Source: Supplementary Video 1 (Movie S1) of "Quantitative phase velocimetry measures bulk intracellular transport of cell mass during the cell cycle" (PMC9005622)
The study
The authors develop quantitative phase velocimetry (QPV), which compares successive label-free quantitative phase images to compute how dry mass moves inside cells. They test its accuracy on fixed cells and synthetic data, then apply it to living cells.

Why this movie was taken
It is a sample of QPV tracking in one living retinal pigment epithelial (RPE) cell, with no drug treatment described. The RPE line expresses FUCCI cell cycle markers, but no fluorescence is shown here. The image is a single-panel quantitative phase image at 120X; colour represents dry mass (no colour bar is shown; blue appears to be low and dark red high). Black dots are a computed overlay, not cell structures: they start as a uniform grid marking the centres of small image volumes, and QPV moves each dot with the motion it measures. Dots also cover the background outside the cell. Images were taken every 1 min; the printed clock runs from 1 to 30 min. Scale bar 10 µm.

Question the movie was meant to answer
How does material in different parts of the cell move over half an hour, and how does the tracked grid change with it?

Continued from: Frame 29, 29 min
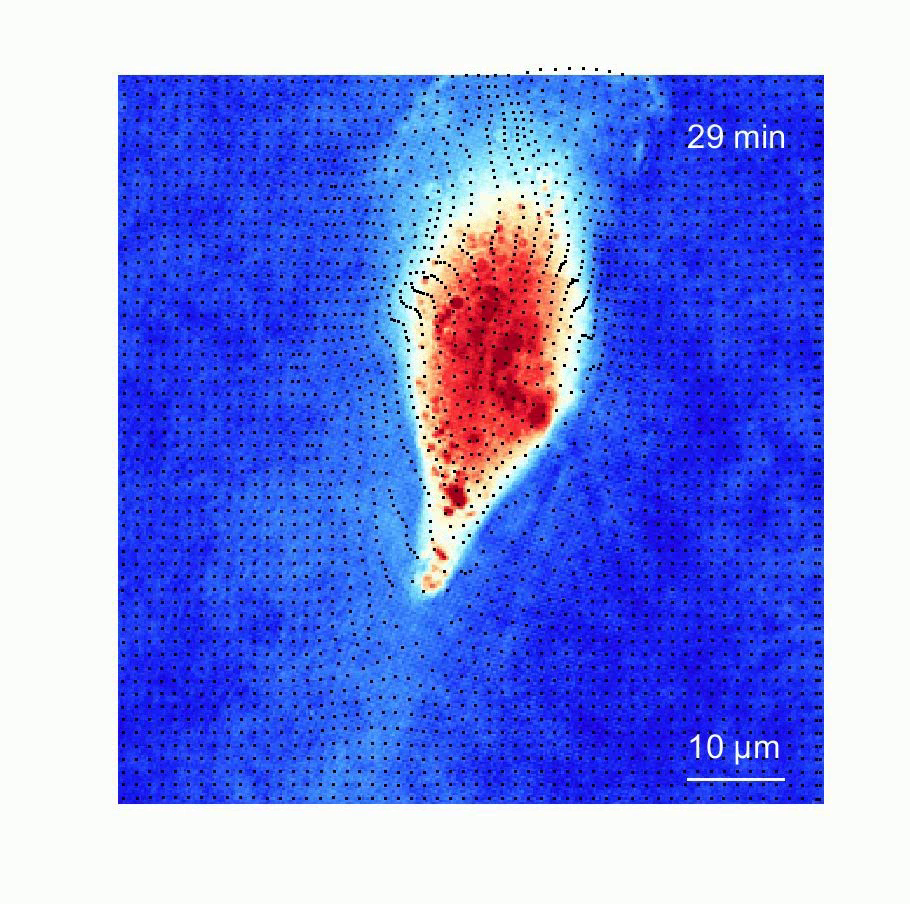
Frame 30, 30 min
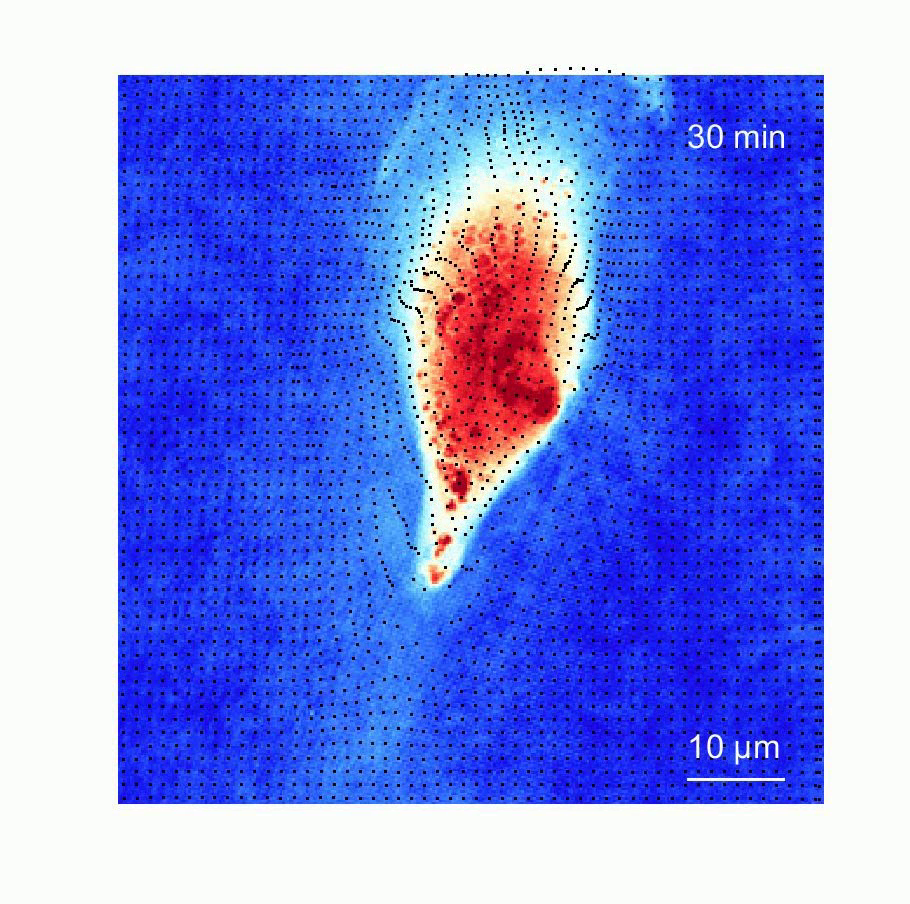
The cell is still hauling its rear forward, but now its rear and tail contents move almost together. The tail tip, the small granules and the larger granule cluster each advance about 1 µm in this minute, so the tail is being carried more than compressed. A faint trace behind the tip is probably membrane or a retraction fibre left on the substrate.

The dense flank clump also advances about 1 µm, and its loose chain closes back into a hook around a lower-mass gap. That reversal favours rotation, overlap or focus over lasting breakup. The body's front advances roughly half as far, so whole-cell translocation continues with some further shortening and mass still piling up behind the front. In the lamella, the detached fold fragment disappears and a thin rim spreads outward on the granule-side shoulder, while a bright fold remains where the opposite shoulder leaves the field; both sides are therefore probably ruffling.

The final grid keeps orderly rows in the body but tight, stepped files at its margins, recording coherent bulk transport with shear at the edges. Lamella dots remain close to their starting grid, so they did not travel out with the advancing rim. Dots stranded beside the tail did not follow its retraction, so they no longer mark cell material.

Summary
An RPE cell crawls by pushing out a thin lamella and hauling its thick body and tail after it; dry mass shows where material goes, but not which molecules drive it. From 1 to 9 min the rim advances, the flank draws in and the tail's spread tip thins away. By 13 min the lamella's side folds subside, and later ruffles appear on one or both shoulders, mostly the one opposite the granules after 21 min. The rim crosses the edge of the field by about 15 min; the companion movie's wider view shows it still advancing, about 10 µm in all by 29 min. The tail taper holds until about 19 min, then lets go: it withdraws 3–4 µm in two minutes and keeps retracting at about 1 µm per minute, slowing only partly at 24–26 min. From 9 to 30 min the tip travels roughly 14 µm. The cell therefore lengthens from about 65 µm at 9 min to 69 µm at 19 min while its tail is held, then shortens to about 61 µm by 29 min as the rear outpaces the front. Its body becomes denser in projection, probably because it thickens. Actin assembly in front, and actomyosin contraction with adhesion release behind, would explain this, though neither is labelled.

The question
The movie answers this partly. Most body mass moves frontward together: the dense flank clump and the body dots advance about 10–13 µm by 30 min, fastest between 18 and 20 min around the tail's release, and body dots stay in orderly, bowed rows. Tail granules move in bursts, while lamellar mass forms and loses ruffles. The grid is uniform at 1 min, is uneven at the lamella base by 9 min, has slanted files at the body's margins by 21 min, and stepped ones at 26 and 30 min. These record converging or shearing motion between the fast body and slow margins. Lamella dots scarcely leave their starting grid although the rim advances about 10 µm. New lamella assembled at the edge would do this, but so would failed tracking, which is weakest in this thin, low-contrast region, at retracting edges and in background, where some dots are left beside the tail. One cell gives no general rule.

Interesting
The tail holds for about 19 min and then releases within a minute, as the body surges; its tip empties during the slower stretch at 24–26 min. Contraction probably builds tension until an adhesion fails. Abrupt retraction of a narrow tail is known in fibroblasts (PMC10881163). I am confident of the hold and release, less of the cause, and doubt that the later slowing is a true second stick. Image paxillin by TIRF alongside phase, and inhibit myosin II or ROCK.

High mass fills more of the body between 21 and 30 min. Half an hour of growth is probably too little to explain this, so rear material likely thickens the body; I am moderately confident. The printed colours cannot settle total mass, because their scale is not given and the top end saturates. Test by summing dry mass over the whole cell in the original wide-field phase data and measuring height by confocal microscopy. FUCCI readout would test early mitotic rounding, an alternative.

The dense hook beside the flank splits and re-forms, and its flank clump swings from beside a low-mass gap to behind it, as if the structure turned while the body moved on. It could be a rotating nucleus with nucleoli, or clustered perinuclear organelles; confidence is low because focus and overlap matter. DNA, nucleolar and lysosome labels with z-stacks would separate these.

